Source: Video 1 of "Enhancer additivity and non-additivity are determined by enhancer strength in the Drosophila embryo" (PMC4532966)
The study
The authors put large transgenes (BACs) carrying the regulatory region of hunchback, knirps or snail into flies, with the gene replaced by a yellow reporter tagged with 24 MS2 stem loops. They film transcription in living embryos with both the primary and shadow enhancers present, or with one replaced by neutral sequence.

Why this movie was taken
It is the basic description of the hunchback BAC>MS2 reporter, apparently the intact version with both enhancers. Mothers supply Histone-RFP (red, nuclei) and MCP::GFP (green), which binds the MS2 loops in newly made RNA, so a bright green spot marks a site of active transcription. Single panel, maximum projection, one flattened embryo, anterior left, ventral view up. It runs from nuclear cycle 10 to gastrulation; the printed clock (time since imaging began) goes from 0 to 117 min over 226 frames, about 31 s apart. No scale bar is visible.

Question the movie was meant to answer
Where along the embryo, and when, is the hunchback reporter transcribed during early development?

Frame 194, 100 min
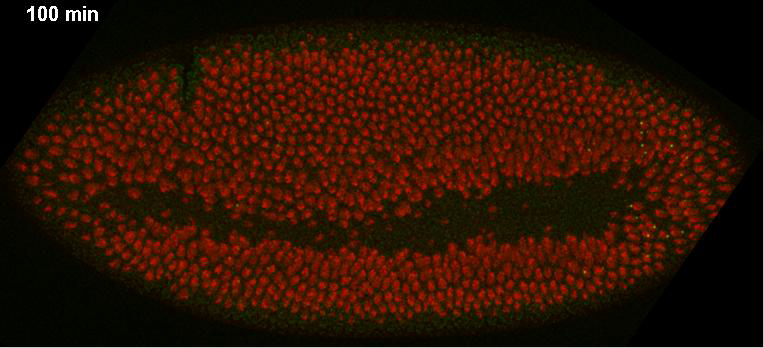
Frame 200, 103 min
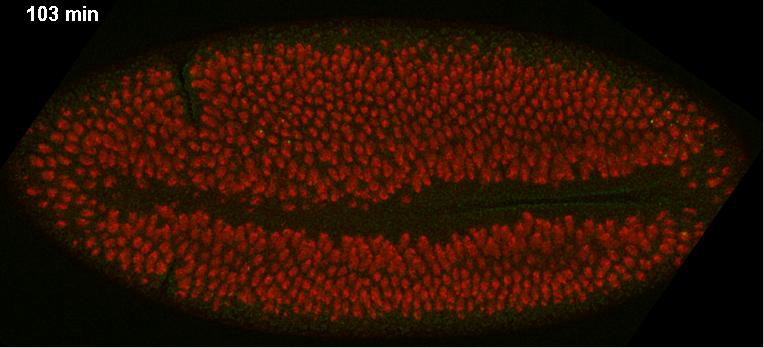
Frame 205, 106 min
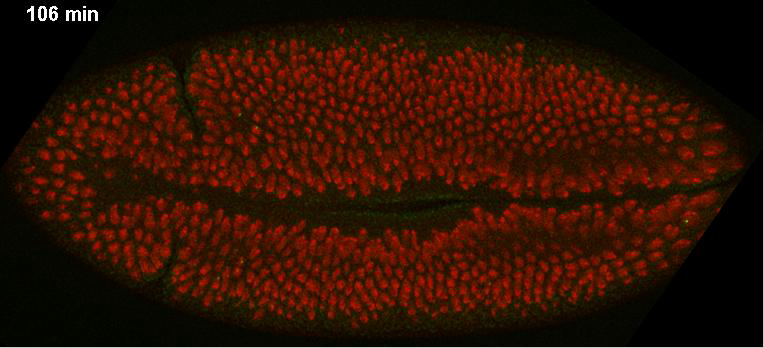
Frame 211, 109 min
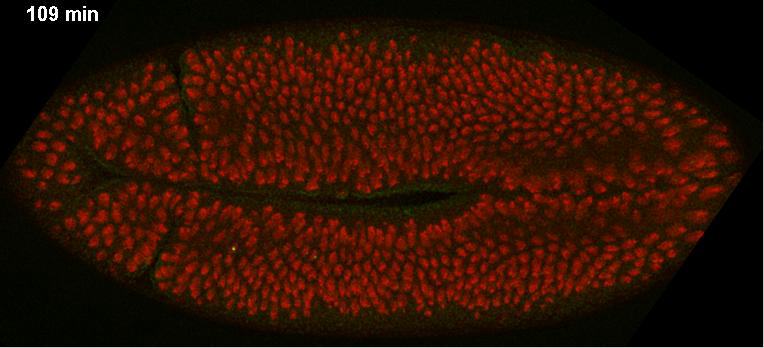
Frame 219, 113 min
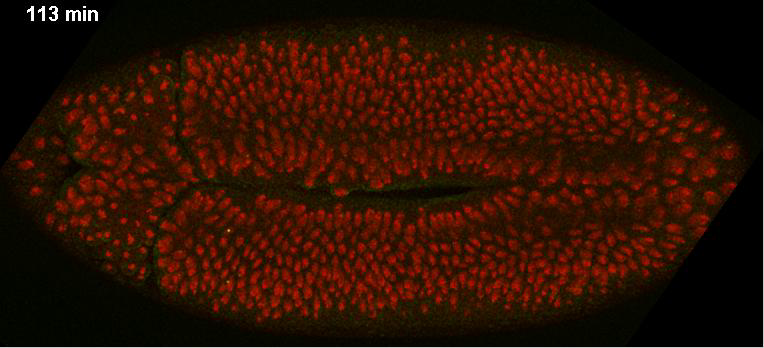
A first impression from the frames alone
Isolated, long-lasting reporter activity during gastrulation after the anterior band has faded. Seen: one or a few nuclei behind the furrow show MCP::GFP spots (for example frames 206, 211, 213, 219 and 226) among hundreds of silent neighbours, starting at different times and lasting minutes. Established: hunchback is later expressed in early neuroblasts, and the BAC may carry elements beyond the early enhancers. Inference: these nuclei could be rare escapees from repression in the old band, or an early sign of a later cell-type programme. The movie cannot separate these.

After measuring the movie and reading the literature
Lone nuclei fire hunchback reporter during gastrulation
In one fly embryo that has begun to fold, about twenty scattered nuclei in and near the old central hunchback stripe briefly turn the reporter back on, a few of them brightly for seven to eleven minutes.

What cannot be tested comes first. This is one embryo. The knirps and snail movies stop as gastrulation begins, and no enhancer deletion, MS2-free embryo or neuroblast marker is available. The cause and the generality are therefore open.

Hunchback is transcribed across the front half of the early embryo, then retreats in late cycle 14 to a central stripe and a posterior band. After gastrulation starts, 23 short tracks of reporter activity appear in the trunk. Three of the 23 are bright and last 7 to 11 minutes; most last 1 to 5. Their peaks, 17 to 27 noise units, are far above the 5.5 maximum at random trunk sites. One or two weak tracks may be noise. In frames 205-226, 63 strong detections lie at the level of the old band and none in the next 160 pixels of trunk.

Activity did not fade smoothly. It nearly vanished around frames 188-193 and partly recovered, with a fixed threshold as well as a noise-scaled one. Posterior spots stayed visible through the dip, though gradual loss of nuclear contrast may contribute.

Tracing nuclei back gives a mixed answer. Of 19 that can be followed, 10 came from the late stripe, against 16% of random sites. But 9 did not, and 13 of 19 were off during frames 169-187, including all three bright long-lasting ones. Eight were active at some point in frames 140-187. Six were last clearly on only in the earlier anterior-band phase, and five show no activity over frames 115-187, four of those at the poorly seen embryo edge. Tracking error is small over 11-18 frames but unvalidated over longer spans, so some nuclei could be confused with neighbours.

So the first reader's 'rare escapees in the old band' is partly right: the territory fits, but these are mostly renewed bursts, not nuclei that never stopped. A stripe-enhancer cause is inferred from published work on the central stripe. The neural alternative is weaker, because the signal does not repeat along the trunk and, from established knowledge, the stage is slightly early. It is not excluded.

The paper analyses hunchback in cycle 13 only; all its figures were opened and none shows these cells. The nearest result is fixed-embryo evidence that the central stripe outlasts the anterior domain within cycle 14. What remains new is modest: live, sporadic firing by about twenty nuclei during gastrulation in a single embryo.

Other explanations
1. Uninterrupted remnant of the stripe: about 0.1. For: 10 of 19 in stripe, 8 of 19 active in frames 140-187. Against: near-silence at frames 188-193; 13 of 19 off in frames 169-187.
2. Early neural (neuroblast/proneural) programme: about 0.15. For: neuroectoderm, isolated cells, several nuclei reactivated outside the stripe; A and B in frame 209 at y 254 and 126, roughly symmetric about y 190. Against: 0 strong detections at x 350-510, where a metameric programme should also appear; the movie ends about 24 min after the furrow, before or at first delamination (established knowledge, not checked in print); the symmetry is one pair only.
3. Visibility change: about 0.1 for the dip and recovery. For: nuclear contrast falls steadily through frames 176-204; A lies in a dim patch. Against: about 20 posterior spots per frame persist through the dip.
4. Random leakage in any nucleus: about 0.07. For: 9 of 19 outside the stripe. Against: 63 versus 0 detections in adjacent regions.
5. Noise or debris: about 0.03. Against: peak z far above the null, tracked motion with tissue, on/off behaviour.

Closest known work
Nearest: PMC3639989 (opened): in fixed embryos the anterior hb domain shuts down early in cycle 14A while a PS4 stripe of nascent-transcript dots persists. Same: territory and persistence of PS4 after anterior shutdown. Left as new: live single-nucleus firing in gastrulation, after the stripe nearly stops, partly in nuclei ahead of it, in one embryo. 
PMC4368514 (opened): PS4 and posterior peaks from the stripe enhancer; a model, no gastrulation. 
PMC8077512 (opened): reviews the central and posterior stripes from mid nc14; studies translation. 
PMC8855600 (opened): hb in neuroblasts; the passage read gives no onset that tests this case. 
PMC7864633 (not opened, abstract): bursting nuclei shape eve stripes; related process, other gene.

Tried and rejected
The first detector was swamped by a bright bottom row; redone with a mask. Automatic linking made A a 17-min track from frame 193; only frames 204-226 are near-continuous, so 11 min is used. My earlier reading, a residual tail of the stripe at 0.7, was lowered after checks: most late nuclei were off in frames 169-187. My earlier statement that lower-flank tracks fall outside the embryo at frame 169 was too broad: 4 of 23 do; the other lower ones are close to the edge. My earlier statement that A exceeds any late-stripe spot rests on sampled frames only. Red signal at spots (rank 0.89 versus 0.50 random) is weak evidence because spots are yellow, so colour bleed is likely; the nucleus of A is dim. The row labels in the a check picture are swapped for B and C. A search on neuroblast timing was refused.

